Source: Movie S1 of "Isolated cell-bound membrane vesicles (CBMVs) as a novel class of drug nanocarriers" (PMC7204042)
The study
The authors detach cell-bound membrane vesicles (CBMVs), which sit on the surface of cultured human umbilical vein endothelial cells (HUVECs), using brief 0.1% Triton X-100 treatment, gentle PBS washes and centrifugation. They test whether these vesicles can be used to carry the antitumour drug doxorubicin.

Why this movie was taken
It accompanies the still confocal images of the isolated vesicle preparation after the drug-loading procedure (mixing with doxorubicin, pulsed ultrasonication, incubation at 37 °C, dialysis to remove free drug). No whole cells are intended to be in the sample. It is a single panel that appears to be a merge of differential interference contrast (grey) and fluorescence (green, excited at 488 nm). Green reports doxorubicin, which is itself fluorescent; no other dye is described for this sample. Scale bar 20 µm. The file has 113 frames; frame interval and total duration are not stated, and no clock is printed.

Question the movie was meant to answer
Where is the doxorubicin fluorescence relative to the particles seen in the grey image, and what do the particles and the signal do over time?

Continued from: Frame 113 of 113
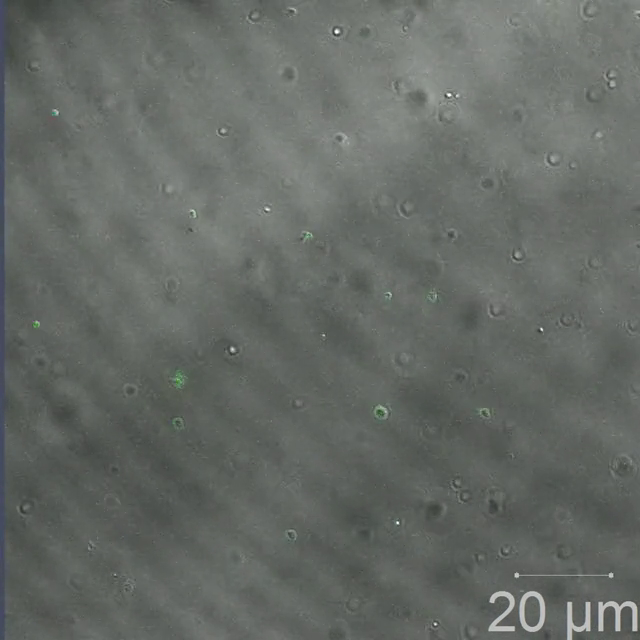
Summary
The sample is a suspension of cell-free endothelial vesicles, from specks near the resolution limit to round bodies about 2–4 µm across. They cannot propel themselves. Weak flow and diffusion carry them sideways and in depth, with some stage or focus drift possible. The direction varies: mostly right and slightly up to frame 10, mixed by frame 17, then locally varied with a weak rightward and upward bias.

Doxorubicin marks a minority of particles. The apparent fall in visible vesicles and drug signal after about frame 8, and the recovery around frames 37–49, coincide with loss and return of fine detail in the recording, so they report neither depth nor drug loss. Many followed vesicles gain, lose and regain signal. One left vesicle, followed from frame 13 to the end, shows drug in frames 17 and 30–31, stays dark until about frame 53, is strongly labelled in frames 57–97, fades, partly recovers at frame 101 and ends unlabelled. The large body below centre regains signal in frames 97–101, 103–110 and 112–113. Such reversals outside the low-detail stretch are best explained by movement through a thin confocal section. No general lysis, fusion or drug release is evident. Frame interval is unknown, so rates cannot be given.

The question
Partly answered. Doxorubicin signal coincides with many vesicle bodies, covering the whole body or forming a compact spot that is probably a cap. The ringed look comes largely from the bright grey outline around a dark centre: in almost every labelled vesicle the drug signal itself is strongest or flat at the centre. Colour is stored too coarsely to exclude a thin rim, so membrane and luminal drug are not distinguished. Drug and body move together over many frames, and signal returns on vesicles that had gone dark (frames 32–57, 94–113), arguing against permanent loss from those vesicles. Loading efficiency, long-term retention and exact localisation remain unresolved: there is no membrane marker or time scale, vesicles leave the section, and some ended dark without recovering.

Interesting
1. Drug signal follows the grey appearance of a vesicle. Wide, dark-centred bodies show little signal, tightening rings and bright points show the most, and bright-centred rings are dark again (left vesicle and the body above centre, frames 46–113). This fits a body crossing the section from one side to the other. Moderate confidence. Test with immobilised vesicles and z-stacks in both channels.

2. A granular doxorubicin patch without a clear outline appears by about frame 87, drifts and becomes more compact and brighter (to frame 113); a smaller one is seen in frames 84–92. They may be drug–membrane aggregates that dialysis would not remove. Low to moderate confidence, since collapsed or defocused vesicles are possible. Test with membrane dye, electron microscopy and vesicle-free doxorubicin taken through the same procedure.

3. The central refractile body, which shows no clear drug after frame 69 apart from a flash at frame 78, is the same vesicle that was brightly labelled near the start and in frames 42–62 and 66–69. It was therefore loaded; its bright-centred look while dark suggests that it sits outside the section, but bleaching or loss cannot be excluded. Moderate confidence in identity, since the track crosses the low-detail frames; low in cause. Test with z-stacks, a membrane dye and repeated imaging at different laser doses.

